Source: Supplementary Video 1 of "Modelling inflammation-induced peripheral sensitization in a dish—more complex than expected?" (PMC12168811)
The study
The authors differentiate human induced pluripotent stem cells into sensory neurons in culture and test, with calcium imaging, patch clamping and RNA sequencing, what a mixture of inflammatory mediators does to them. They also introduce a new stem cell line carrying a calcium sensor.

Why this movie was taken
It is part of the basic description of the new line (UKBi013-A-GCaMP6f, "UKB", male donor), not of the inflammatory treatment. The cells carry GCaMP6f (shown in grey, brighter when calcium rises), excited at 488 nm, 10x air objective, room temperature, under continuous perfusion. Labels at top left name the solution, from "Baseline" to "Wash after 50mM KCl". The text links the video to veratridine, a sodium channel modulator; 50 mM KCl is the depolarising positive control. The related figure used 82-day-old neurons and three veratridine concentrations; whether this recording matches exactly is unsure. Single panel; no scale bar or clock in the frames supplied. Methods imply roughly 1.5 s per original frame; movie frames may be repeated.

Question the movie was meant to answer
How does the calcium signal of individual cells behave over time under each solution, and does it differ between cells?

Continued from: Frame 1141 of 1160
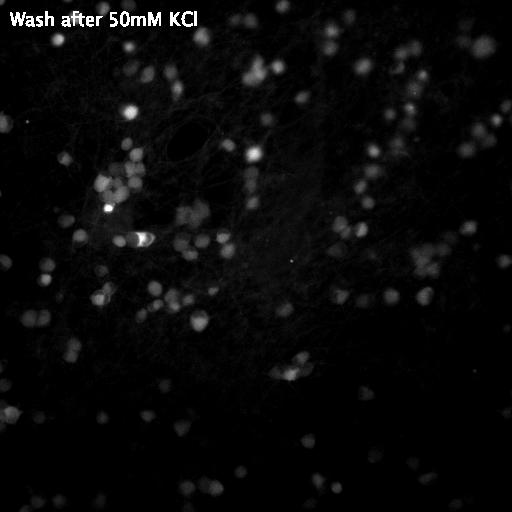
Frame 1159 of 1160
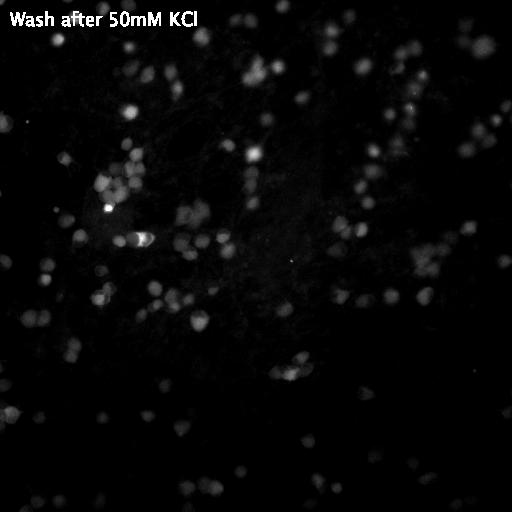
The neurons' axons go on clearing calcium while almost all cell bodies keep their KCl load. Over these 18 movie frames, at most about 27 s, the neurite meshwork fades gradually until only faint traces remain, so its recovery was incomplete at the start of this interval. This fits potassium washing away and axonal calcium channels closing.

Most somata dim by less than a tenth. Their bulk and mitochondrial release probably slow recovery, while leftover veratridine or sodium load may keep some depolarised. The plateau cells that had dimmed under KCl hold or extend their regained signal, consistent with renewed entry through recovered channels. A very dim small cell near the right edge falls to near rest, so at least one cell body can already repolarise and extrude calcium. The tiny body left of the elongated cluster, dark throughout KCl, flashes on again within a few frames, as in earlier washes; it may be a neurite swelling with its own intermittent activity.

The recording is ending before general somatic recovery, so slow clearance cannot be told from calcium overload. It does show that cells differ in veratridine threshold, onset and decay, whereas KCl recruits many that veratridine left quiet.

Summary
Veratridine hinders sodium channel inactivation, so susceptible neurons depolarise and admit calcium through voltage-gated channels, which GCaMP6f reports. KCl depolarises them directly. Times assume at most 1.5 s per frame.

The neurons are quiet at baseline (frames 1–34, up to about 50 s). After 10 µM veratridine a few raise calcium (frame 181, up to 4.5 min); by frame 277 most have recovered and three remain raised. At 30 µM about twenty-five are active by frame 406 and about fifty or more by 418 (up to 10.5 min), with recruitment peaking early in the wash. Some recover, but about forty-five hold a plateau through frame 781 (up to 19.5 min), perhaps through lingering drug or sodium load. At 50 µM about eighteen join by frame 922 (up to 23 min), nearly all of them cells that had answered 30 µM and recovered. KCl then raises about 95 quiet cells, most within about 8 s (frames 1090–1096, up to 27 min). Some seventy of these never visibly answered veratridine. Neurites largely clear calcium by frame 1159, while cell bodies stay loaded.

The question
The movie clearly shows that cells differ. Under 10 µM veratridine a few rise at different moments, cycle, or recover quickly or slowly (181, 277). Under 30 µM the 10 µM responders rise first, then recruitment is broad; cells plateau, cycle or recover individually (406–781). Under 50 µM few new cells appear, but nearly half of the plateaus climb by more than a fifth (922). KCl drives fast, nearly shared rises, led by cells that had answered veratridine (1096), with little somatic recovery by 1159.

Concentration dependence is only partly answered. Recruitment seems nearly exhausted after 30 µM, but doses are cumulative, plateaus carry over and solution arrival lags the labels. Randomised doses, traces normalised per cell and a longer final wash are needed.

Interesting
1. Neurites and cell bodies part ways. The meshwork fades while somata stay raised after 30 µM, 50 µM and KCl (634, 1069, 1159). Axons may clear calcium faster, or depolarised somata may stop driving them. The pattern is fairly sure, the cause uncertain. Test: faster imaging of both compartments with patch recording, plus a mitochondrial exchanger blocker.

2. Response length is a habit in some cells and not in others. About a dozen cells are brief after both 30 and 50 µM, two of them repeating a pair of rises with nearly the same spacing. At least eight others go from brief to sustained, as did all six cells that were transient after 10 µM. Profiles used as subtype signatures in mouse (PMC5364547) may therefore shift with dose or history here. The pattern is fairly sure; dose and order cannot be separated. Test: repeat one dose with long washes, and image sodium.

3. KCl treats cells according to their veratridine history. Recovered responders rise about two frames before cells that never responded, with little influence of position (1096). Some still-raised cells, especially early 10 µM responders, dim under KCl and rebound in its wash (1099–1141). Lower thresholds or leftover drug could explain the lead, and calcium-channel inactivation the dip. Both patterns are fairly sure, the mechanisms speculative. Test: apply KCl before veratridine, and record voltage and calcium current together.

